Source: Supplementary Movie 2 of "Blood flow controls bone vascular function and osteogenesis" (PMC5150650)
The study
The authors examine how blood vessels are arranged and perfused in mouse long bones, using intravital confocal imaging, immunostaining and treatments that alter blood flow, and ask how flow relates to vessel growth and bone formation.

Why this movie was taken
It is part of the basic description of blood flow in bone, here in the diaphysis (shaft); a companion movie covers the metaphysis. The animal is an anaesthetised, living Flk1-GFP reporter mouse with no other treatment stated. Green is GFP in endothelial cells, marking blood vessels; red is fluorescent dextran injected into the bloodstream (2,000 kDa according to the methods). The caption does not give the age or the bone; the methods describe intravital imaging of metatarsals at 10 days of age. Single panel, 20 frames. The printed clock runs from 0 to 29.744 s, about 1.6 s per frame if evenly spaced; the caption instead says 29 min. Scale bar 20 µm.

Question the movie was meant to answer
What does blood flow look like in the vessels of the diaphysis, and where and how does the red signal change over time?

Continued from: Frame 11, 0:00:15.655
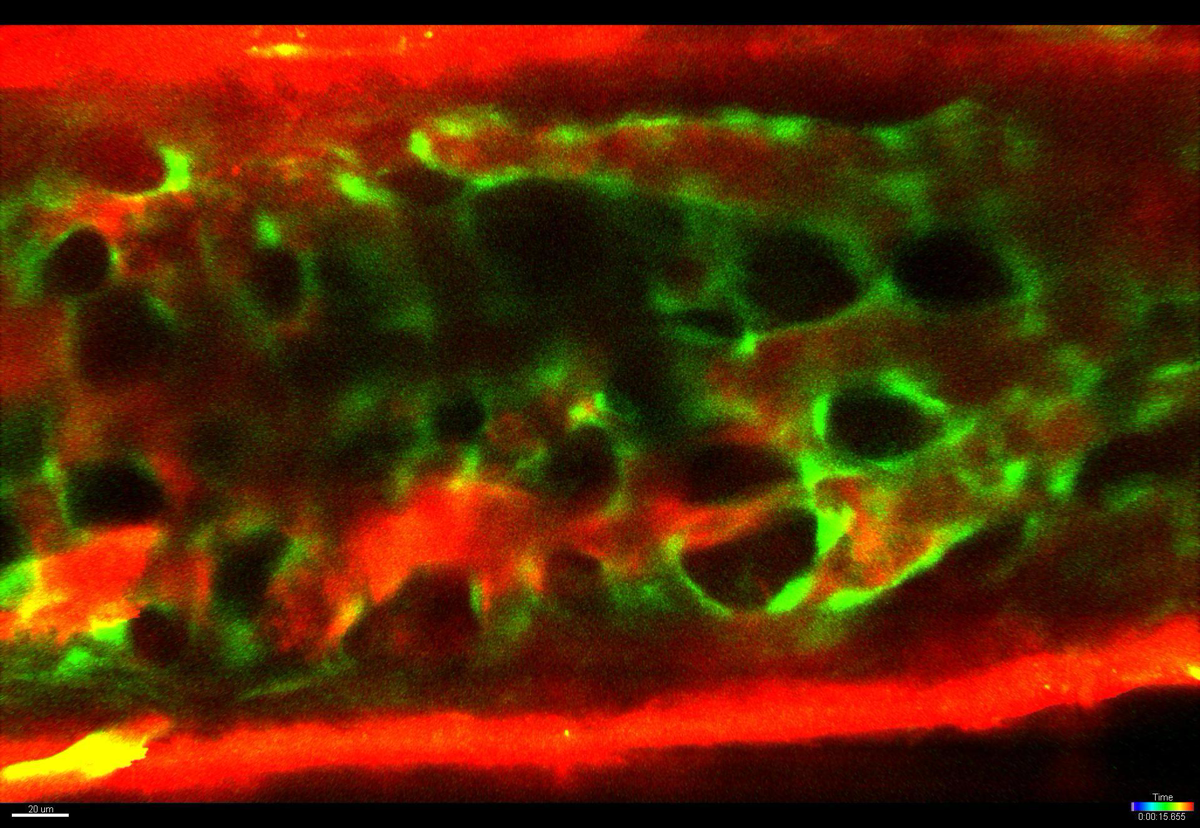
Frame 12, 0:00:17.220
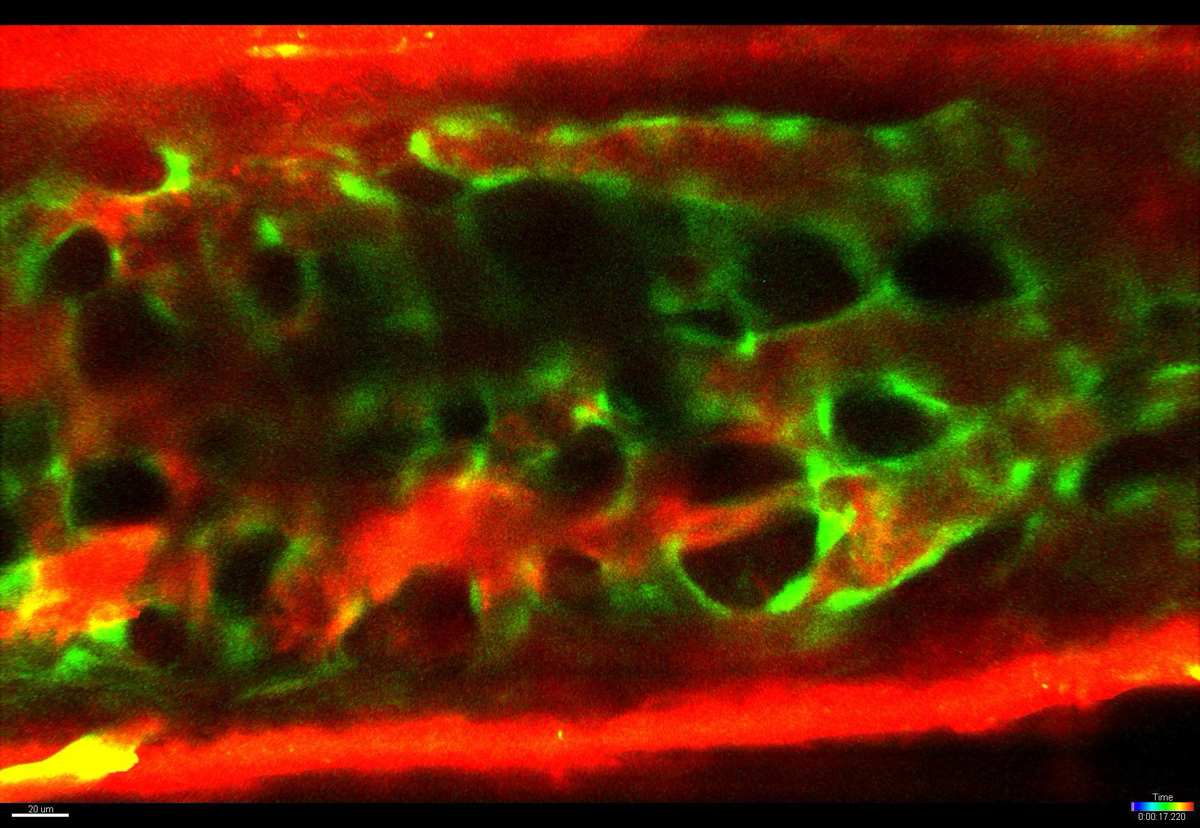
Blood in the channel beside the large lower island has redistributed again, this time away from the outer wall. At 15.7 s dextran overlapped the GFP-lined endothelium there; now that stretch is mostly GFP alone, and the tracer forms a more compact band running down from the corner across the middle of the lumen. The wall stayed in place, so blood cells have probably displaced plasma from its surface. As with the earlier loss on the island side, this argues against lasting uptake or binding of dextran by these endothelial cells.

In the corner by the island, a dim area about 8-10 µm across, rimmed by dextran and GFP, has kept its place and shape since 0 s. While the blood beside it changes in every frame, this pocket does not, so a fold or recess of the endothelium is most likely, or a blood cell lodged there throughout.

Islands in the middle of the marrow moved together by about 2 µm along the shaft, probably from body motion. The broad channels stay filled and the long vessel faint but changing.

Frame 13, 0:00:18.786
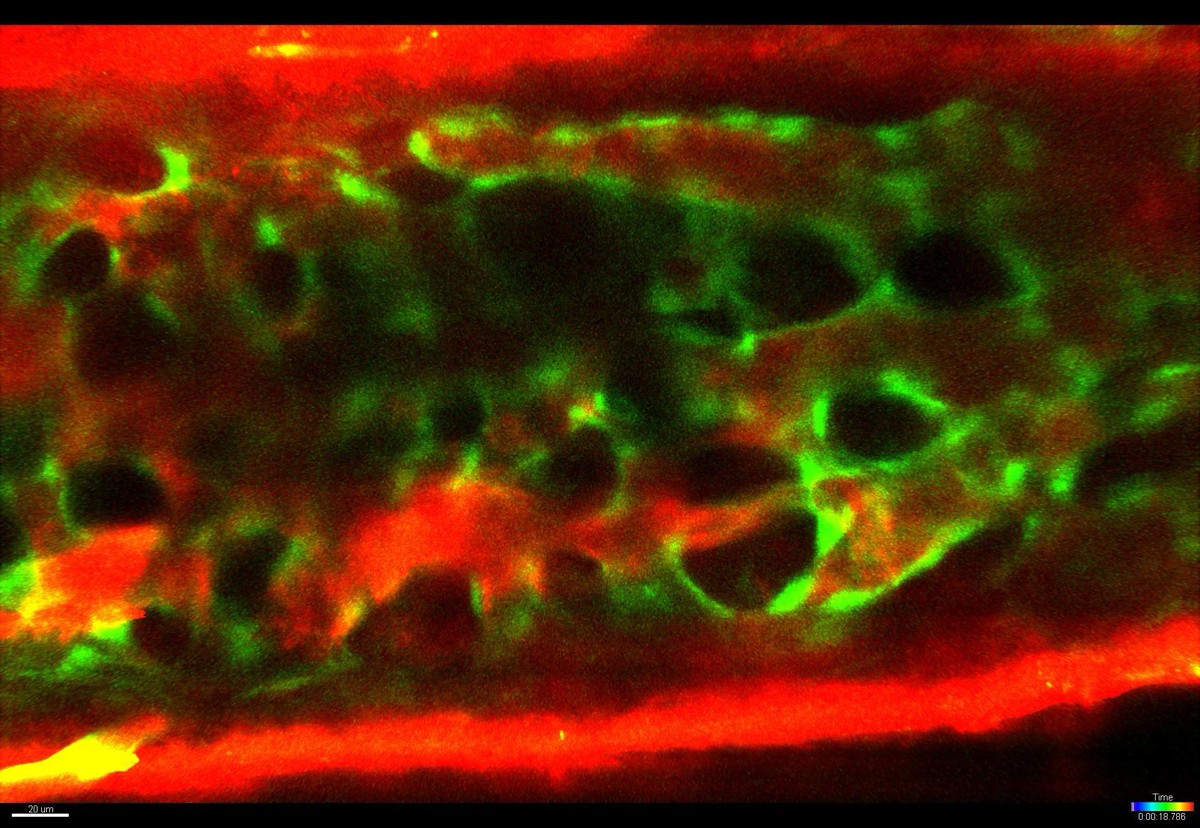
Plasma and cells keep rearranging just outside the corner by the large lower island. The dextran band keeps its general course across the lumen but has become patchier, arching away from the island and leaving dimmer areas toward the outer wall. The change is much like that of the previous interval and many times larger than the fluctuation in neighbouring bone, so moving blood, not noise, is the likely cause.

The dim corner pocket keeps its place, size and rim of dextran and GFP, as it has from the start. The contrast with the lumen beside it is informative: blood there renews its pattern within 1.6 s, while the pocket has held for almost 19 s, so passing cells cannot explain it. A fold or recess of the wall, or a lodged cell, remains possible.

The mid-marrow strip that was displaced at 17.2 s has returned to rest, and tissue lower down is now displaced by 1-2 µm, again probably body motion. The broad channels stay filled and the long vessel faint, with no advancing front.

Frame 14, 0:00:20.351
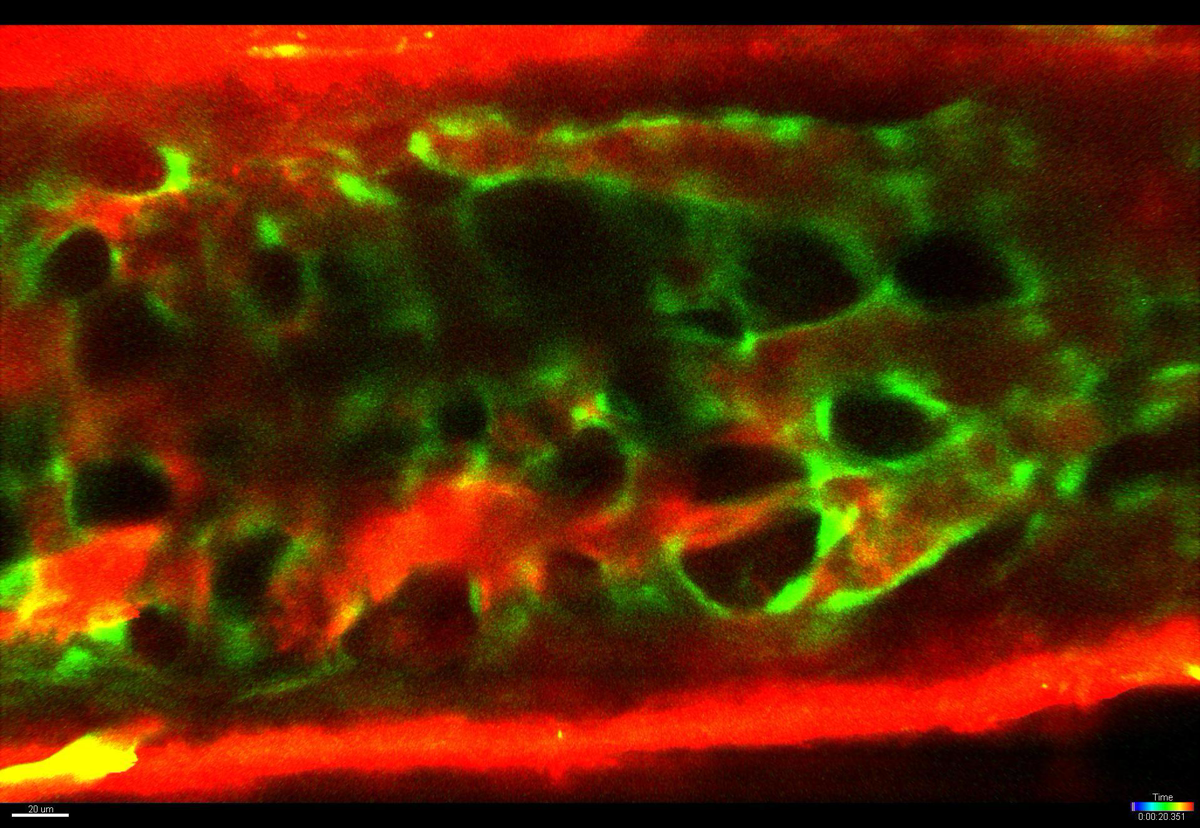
Blood just outside the corner by the large lower island has redistributed again. The dextran band that arched continuously from the corner down across the lumen at 18.8 s has broken into an upper patch and a lower patch, with a dimmer stretch between them. The outer wall keeps its shape, so blood cells have probably displaced plasma there, although a small shift in the scan could account for some of the change.

The dim pocket in the corner is still there, as it has been since 0 s, though its contrast is a little weaker in this frame. It moved roughly 2 µm along the shaft with the GFP-bright endothelial junction beside it, as expected of a fold or recess of the wall, or of a cell held against it, rather than a freely flowing cell.

Neighbouring mid-marrow islands shifted 2-3 µm the same way, so this is again probably body motion. The islands stay dark, the broad channels filled and the long vessel faint but changing in its mottling.

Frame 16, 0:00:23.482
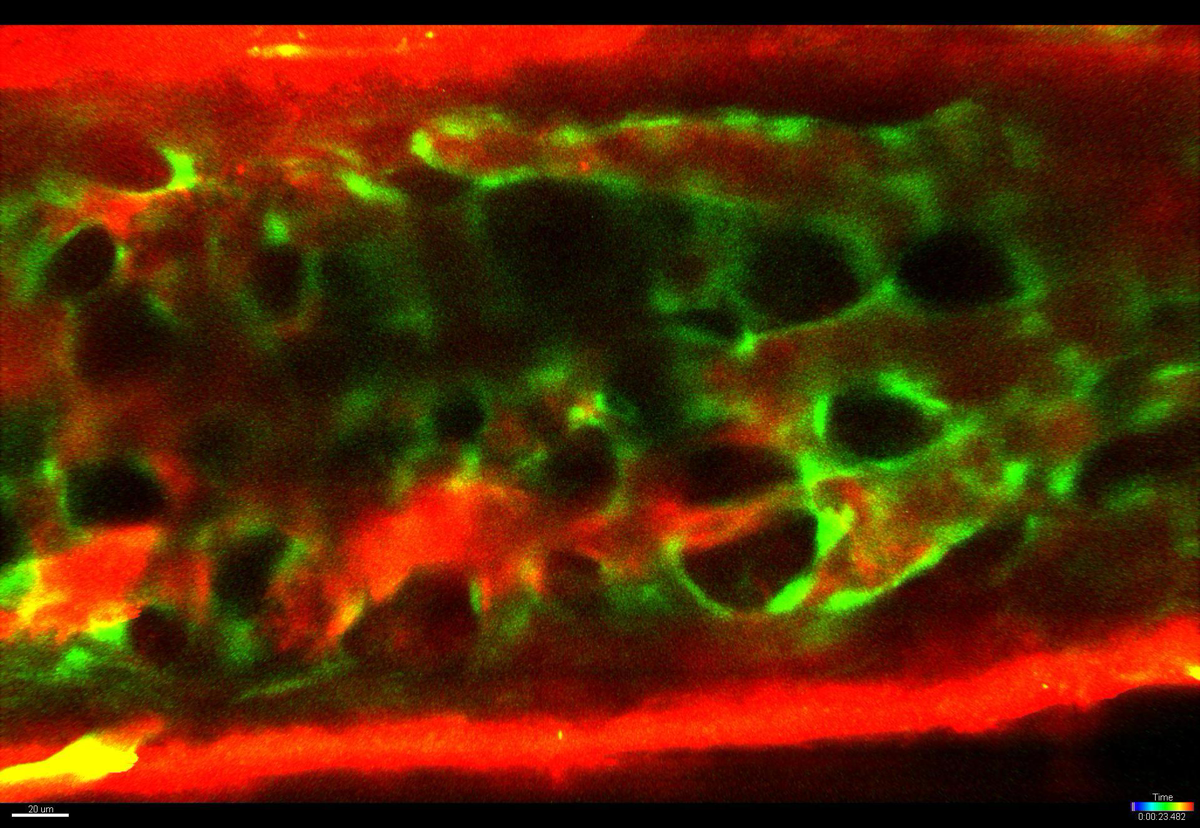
Blood in the channel beside the large lower island keeps redistributing. The two dextran patches of 20.4 s rejoined briefly at 21.9 s into a band curving down from the corner; by 23.5 s that band had spread into a weaker, mottled signal across the lumen. The outer wall stayed put, so plasma and blood cells have probably rearranged again. The dim corner pocket persists unchanged.

The long vessel now contains a compact dextran-bright spot about 3 µm across, near its wall and sharper than the brighter patch that often lies there. It may be a tracer aggregate or small circulating body. In the same vessel, a broader dextran patch also lay successively closer to the vessel's GFP-bright end at 20.4, 21.9 and 23.5 s, by about 22 µm in all. If these are one plasma parcel, blood there moves slowly toward that end, but mottled contents are easy to mismatch.

Mid-marrow islands returned 2-3 µm to rest while upper islands were displaced by a similar amount, as expected of one brief body movement met at different points of the scan. The broad channels stay filled.

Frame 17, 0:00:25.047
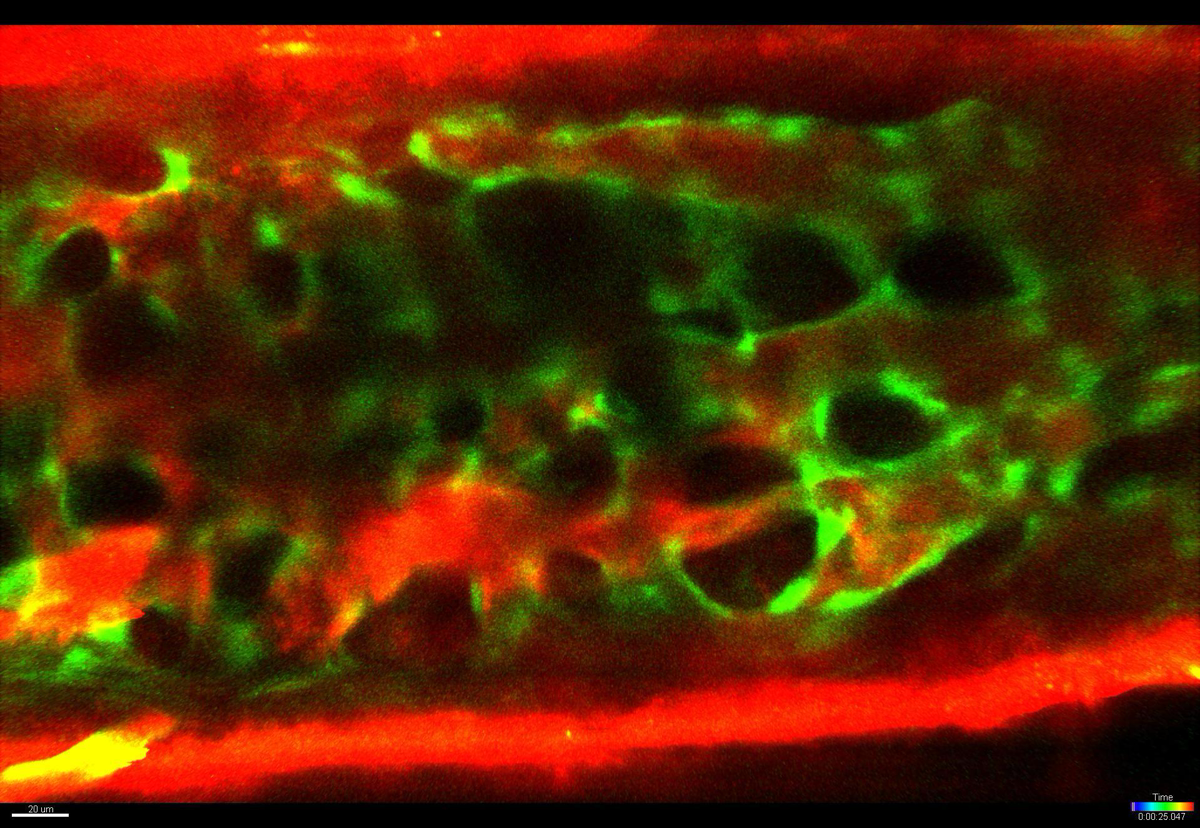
Blood in the long vessel has probably carried the small dextran-bright spot along. At 23.5 s it lay near the wall; now a fainter compact spot lies about 7 µm closer to the vessel's GFP-bright end, and its former place has dimmed. The vessel outline changes little, so a small body moving slowly and partly out of focus fits better than a fixed deposit. Two positions alone remain tentative, but the direction matches that of the broader patch before it.

In the channel beside the large lower island, dextran has gathered into a streak along the island-side wall, running down from the corner and again overlapping the GFP there, while the middle of the lumen is mottled. Plasma and cells are still rearranging. The corner pocket keeps its rim and its contrast.

The largest filled channel keeps its outline and brightness, and the island against it has not visibly brightened, so there is still no visible tracer spread. The upper tissue has returned to rest and the lowest tissue is displaced by about 3 µm, probably the same kind of brief body movement.

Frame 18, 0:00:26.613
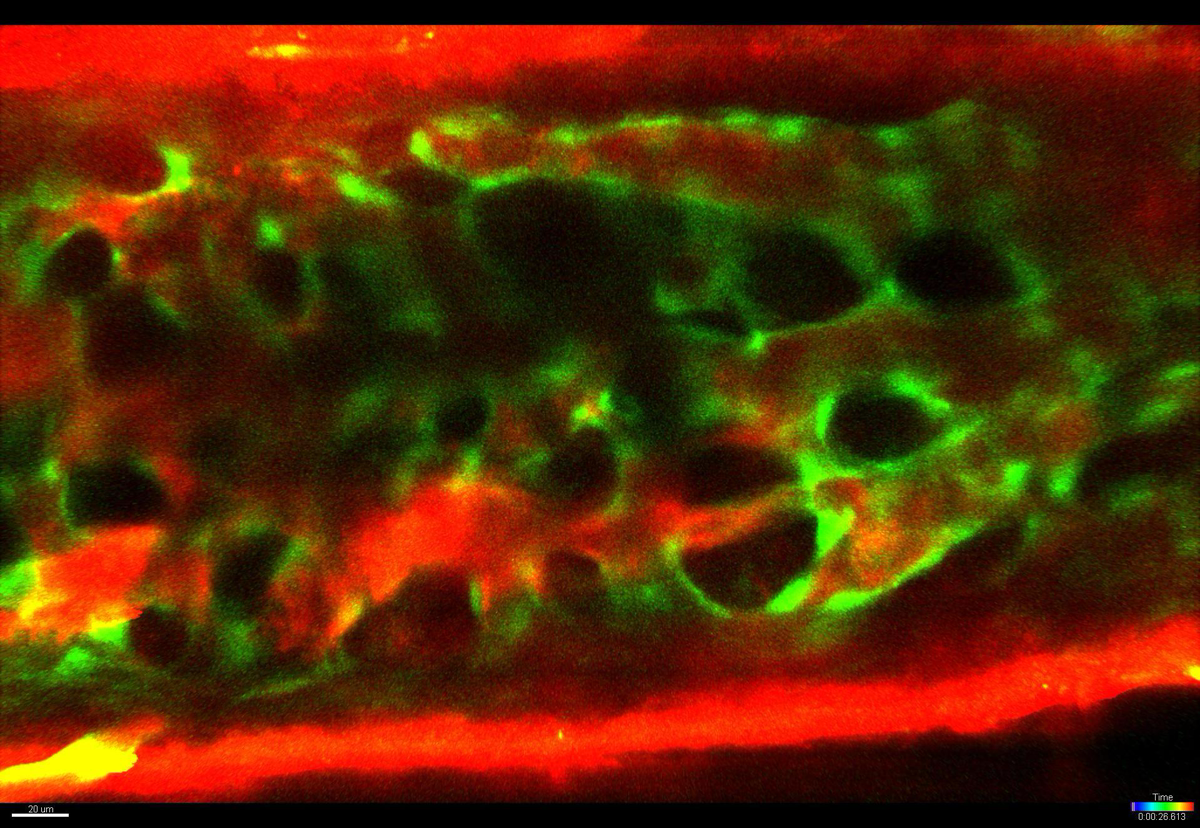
Blood in the long vessel is still moving the small dextran-bright spot: it now lies about 10 µm closer to the vessel's GFP-bright end than at 25.0 s, having also moved away from the wall. Three positions in line, about 17 µm in 3.1 s, make a slowly travelling body more likely than separate flickers and give roughly 5 µm/s. Mottled plasma fluctuates around it, so an aggregate, a platelet-sized body or a cell fragment cannot be told apart, and a body slipping along the wall could lag behind the plasma.

In the channel beside the large lower island, the dextran streak that hugged the island-side wall at 25.0 s has been replaced by a broader patch in mid-lumen, while the outer wall keeps its place. Plasma and blood cells have probably rearranged again. The dim corner pocket and its rim are unchanged.

The largest filled channel keeps its outline and even brightness, and the island bordering it has not visibly brightened.

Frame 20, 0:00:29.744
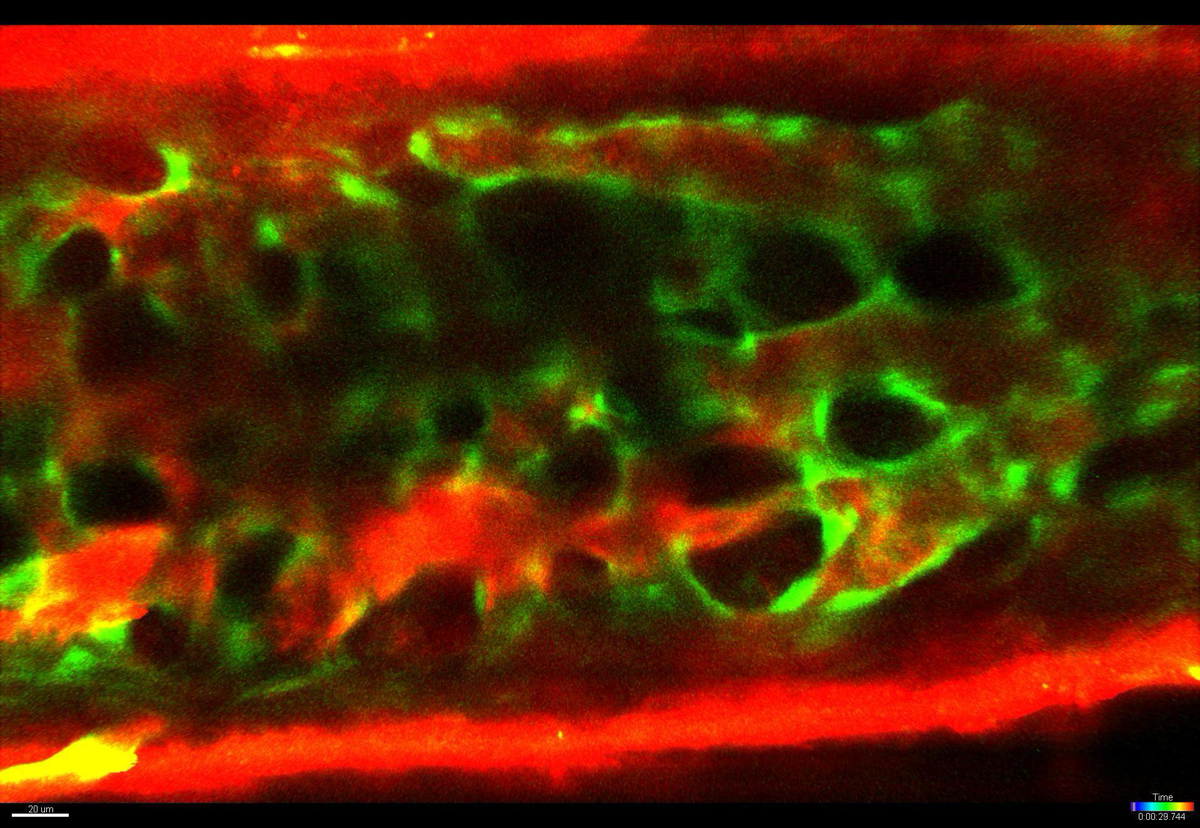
Blood in the long vessel carries the small dextran-bright spot to the end of the movie. At 28.2 and 29.7 s it has moved two more steps toward the vessel's GFP-bright end, so it has covered about 31 µm in 6.3 s, a steady 5 µm/s. The larger body seen from 3.1 to 7.8 s advanced the same way along the shaft, probably at about 25 µm/s. In adult calvarial sinusoids red cells average about 0.2 mm/s (PMC7156750), so either flow in these segments is slow or such bodies lag behind the plasma.

Beside the large lower island, the mid-lumen dextran of 26.6 s split into streaks by 28.2 s and formed a curved band at 29.7 s, while the walls and the dim corner pocket kept their shape. Another brief displacement of 2-3 µm is probably body motion.

The broad channels end bright, the long vessel faint and the islands dark. A narrow filled arm beside the large island and a patch near the GFP-lined island brightened by about 20-30% during the movie, but GFP there rose too, so slow refocusing probably contributes. The shaft's sinusoids therefore exchange blood within a largely stable pattern of uneven filling.

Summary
Marrow in the bone shaft is perfused through interconnected, Flk1-GFP-lined sinusoids, where dextran marks plasma and blood cells probably appear as dim gaps. Tracer was already present at 0 s. It strongly filled broad channels along one side of the marrow, while the long vessel near the opposite edge stayed faint and patchy; this pattern lasted to 29.7 s.

Within it, contents kept moving. In the channel beside the large lower island, dextran patches rearranged in every interval while the walls kept their shape, and the long vessel's mottling also changed each time, well above the fluctuation in neighbouring bone. A dextran-bright body about 9 µm across probably travelled from near the right end of the field into that channel and past the island's foot (3.1-7.8 s). A smaller spot moved 31 µm along the long vessel (23.5-29.7 s). The islands stayed dark, so dextran showed no visible spread into them. Repeated brief shifts of 2-3.5 µm, always the same way along the shaft, were probably breathing or other body motion, and the endothelium showed no remodelling.

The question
The movie answers partly. Dextran distribution in the diaphysis is uneven and largely stable, as comparison of 0, 15.7 and 29.7 s shows, with no advancing front or washout. Two small regions brightened by about 20-30%, but GFP rose there too, so refocusing probably contributes. Red signal changes most beside the large lower island, then in the long vessel and other dim lumens, and its pattern there is renewed within 1.6 s. Two bodies suggest flow in the same direction along the shaft, at about 25 µm/s (four sightings, identity assumed) and 5 µm/s (five in line). Both are slower than the 0.2 mm/s reported for adult calvarial sinusoids (PMC7156750), but they may lag behind plasma. In the broad channels the signal is largely clipped, so steady brightness could mean brisk supply or near-stasis. These rates use the printed clock. The caption's 29 min is probably a slip for seconds, because the companion movie's "22 min" likewise spans 22 s on its clock.

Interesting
1. Neighbouring sinusoids differ: the broad channels are smooth and bright, the long vessel faint and mottled. Plasma and blood cells may divide unequally at branches. The brightness difference is clear, but the smoothness may be clipping, and partial focus could dim the long vessel. Labelled red cells, lower gain, z-stacks and fast line scans would test this.

2. A dim pocket 8-10 µm across, in the corner by the large lower island, stayed unchanged from 0 to 29.7 s while the blood beside it was renewed in every frame. A fold or recess of the endothelium is most likely, but a lodged or crossing blood cell is possible. Persistence is certain, identity is not. Leukocyte and nuclear labels with rapid z-stacks would distinguish them.

3. The travelling dextran-bright bodies could be tracer-carrying phagocytes, aggregates or plasma pockets. Confidence is good that the small spot moved, moderate that the larger sightings are one body, and low for identity. Myeloid labelling, faster imaging and checking the injected dextran for aggregates would help, and many such tracks would map flow direction.

